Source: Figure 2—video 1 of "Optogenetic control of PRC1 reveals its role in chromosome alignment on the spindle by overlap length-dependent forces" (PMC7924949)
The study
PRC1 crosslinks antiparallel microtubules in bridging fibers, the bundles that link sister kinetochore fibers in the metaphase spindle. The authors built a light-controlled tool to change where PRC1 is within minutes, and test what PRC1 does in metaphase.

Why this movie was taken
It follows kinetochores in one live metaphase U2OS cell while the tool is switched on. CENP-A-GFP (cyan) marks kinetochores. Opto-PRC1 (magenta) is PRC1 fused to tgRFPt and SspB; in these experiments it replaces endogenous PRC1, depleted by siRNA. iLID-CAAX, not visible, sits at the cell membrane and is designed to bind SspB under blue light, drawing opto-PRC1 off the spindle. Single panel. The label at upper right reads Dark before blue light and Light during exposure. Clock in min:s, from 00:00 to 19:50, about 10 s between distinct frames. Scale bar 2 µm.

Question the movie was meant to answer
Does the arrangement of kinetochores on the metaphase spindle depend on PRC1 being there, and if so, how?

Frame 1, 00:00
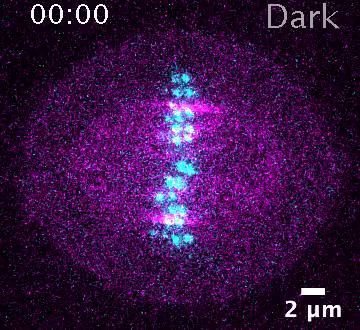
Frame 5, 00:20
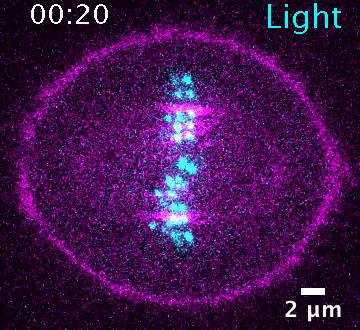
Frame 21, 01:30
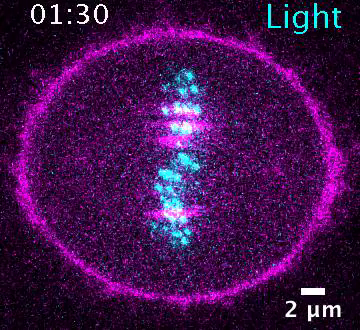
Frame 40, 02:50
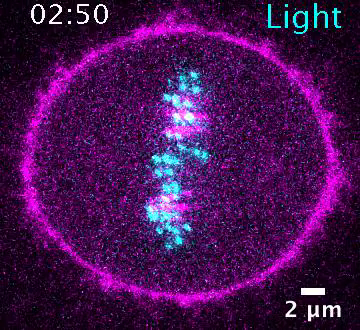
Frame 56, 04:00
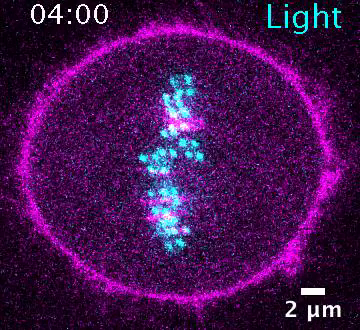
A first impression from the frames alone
Bridges release opto-PRC1 after a lag, then nearly exponentially, with no obvious fast phase. Seen: the rim appears by 00:10 and is strong by 01:30, yet my streak estimates stay near 90% at 01:30, then fall to about 70% (02:50), 50% (04:00), 30% (05:50), 12% (10:10), 6% (12:10) and 1% (16:20). That looks like a lag of about a minute followed by halving roughly every 2.5–3 min. Known: the RPE1 bleaching data cited in my notes give exchange in about 6 s for roughly half of PRC1, which would predict an early drop of up to half once the free pool is trapped. Inference: local rebinding, a residual free pool that keeps bridges saturated, or coupling between PRC1 loss and bridge microtubule loss may set the rate, rather than simple unbinding. The streaks that seemed to enter focus at 01:30 could create part of the lag.

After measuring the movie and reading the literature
Bright spindle bridges release PRC1 over minutes
When blue light pulls the crosslinker PRC1 to the cell edge, the bright bridging bundles empty over several minutes, as the paper already reports; an early delay is seen in some cells but is exaggerated by a clipped display, and in this cell, though not clearly in all, dim PRC1 elsewhere on the spindle leaves within about 40 seconds.

FRAP of opto-PRC1, unclipped volumes and tubulin in this cell are needed to decide mechanism and were not available. A check for a fast diffuse phase in the other cells was run and largely went against its being general.

How fast does PRC1 leave bridging fibers when a membrane trap opens? Bright signal over the plate falls with a half-time near 3.3 min and is almost gone by 16 min. Slow loss is seen in 4 of 4 removal cells. The paper already reports it: half-time 4.2 min, 88% removed in 20 min.

The lag depends on what is counted. Only the brightest cores show a clear 2 min delay; at lower thresholds none is fitted, and the streak regions' mean falls about 12% by 40 s. About two-thirds of core pixels are at the display ceiling until 2 min, and lag-free simulations with clipping mostly yield false lags of up to about a minute. Bundles drift, and one brightens as if entering focus. Clipping alone does not make bright-core area grow, yet it grows by a quarter, and one isolated bundle stays nearly flat for 1.5 min. A delay or early rise appears in 3 of 4 cells; the fourth falls at once. The paper's figures hold the same mixture: its fit starts at 1.11 on data normalised to 1, and single-cell traces either rise first or fall.

In the main cell a fast phase exists outside the streaks. Half-spindle signal falls with a time constant near 0.4 min, the rim half-fills in 0.43 min, and four-fifths of early spindle loss is outside the bright bundles. So "no fast phase" is wrong here. But raw diffuse loss in the first minute is 25%, 11%, 5% and 3% across the four cells, so I do not claim it for the system.

The supposed conflict with FRAP is weak. Endogenous PRC1 in RPE1 metaphase recovers in 6 s, to 55%, but FRAP measures exchange with a full free pool. The paper's mean cytoplasm stays flat and opto-PRC1 is about twofold over normal, so rebinding is plausible. I infer rebinding or tighter overlap binding at about 50%. Bridge loss alone is unlikely: microtubules per bridge fall from about 14 to 6, less than PRC1 does.

Verdict: the main curve is in the source paper; what remains is a cell-variable first minute that needs raw volumetric data.

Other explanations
1) Display clipping plus streak drift makes the lag. For: 66-71% clipped cores, simulated false lags, a streak brightening or entering at 1-2 min. Against: clipping cannot make area>200 rise; Fig 1-video 1 lags at low thresholds too. Explains most of the main-movie lag: about 50%. 2) Light-driven rise in tgRFPt brightness or in spindle PRC1. For: 28% jump in the first light frame; control without iLID about 1.2 after 10 min versus about 0.98 without 488 light. Against: only about +6% on average at that movie's second dark-to-light switch, and no jump in flanks at the first. About 15%. 3) Loosened PRC1 redistributes onto central overlaps. For: cores grow while periphery fades. Against: inseparable from focus change; about 20%. 4) Bridge microtubule loss sets the rate. For: lower streak shortens 53 to 44 to 15 px by 6 min; microtubules per bridge fall after removal (Fig 4G). Against: Fig 4G shows roughly 14 to 6 microtubules at 20 min, less than the 88% PRC1 loss, so it cannot be the whole cause; no intermediate times. About 15%. 5) Simple unbinding at the RPE1 FRAP rate into an empty pool: about 5% for bridges. 6) Bleaching: against, the control without 488 light stays at about 0.98 after 10 min; under 5%.

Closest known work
Nearest: PMC7924949 (source, opened): same removal curve and half-time; fits one exponential to the whole spindle, does not separate bridges from diffuse signal. Left as new: only the threshold- and region-resolved first minute, not general across 4 cells. PMC8500333 (opened): endogenous mGFP-PRC1 FRAP in RPE1, metaphase recovery time 6 s, fraction 0.55; telophase 124 s, 0.27. Same: fast and non-recovering fractions in metaphase. Differs: steady-state exchange, endogenous level, other cell line. PMC9364240 (opened): passages found cite the optogenetic perturbation, no removal kinetics. PMC6616649: search abstract only.

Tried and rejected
Peak brightness as a release measure: clipped. Light-induced brightness step as general cause: not repeated at the second switch. Upper-streak tracking: tracks merge by about 3 min; only the lower streak used. Moving-cytoplasm subtraction: gives 0.47 at 60 s (about 0.3 by 100 s) but boxes gain rim haze (35.7 to about 47), so fixed-background values preferred. The cytoplasm-referenced drop in Fig 2-video 2 (30.8 to 22.3) was not counted, because it comes mostly from the reference rising 19.1 to 26.1. High-pass ridge measure: tau 12.6 min, noise passes its threshold. Searches on light-trap kinetics and rebinding gave nothing close.

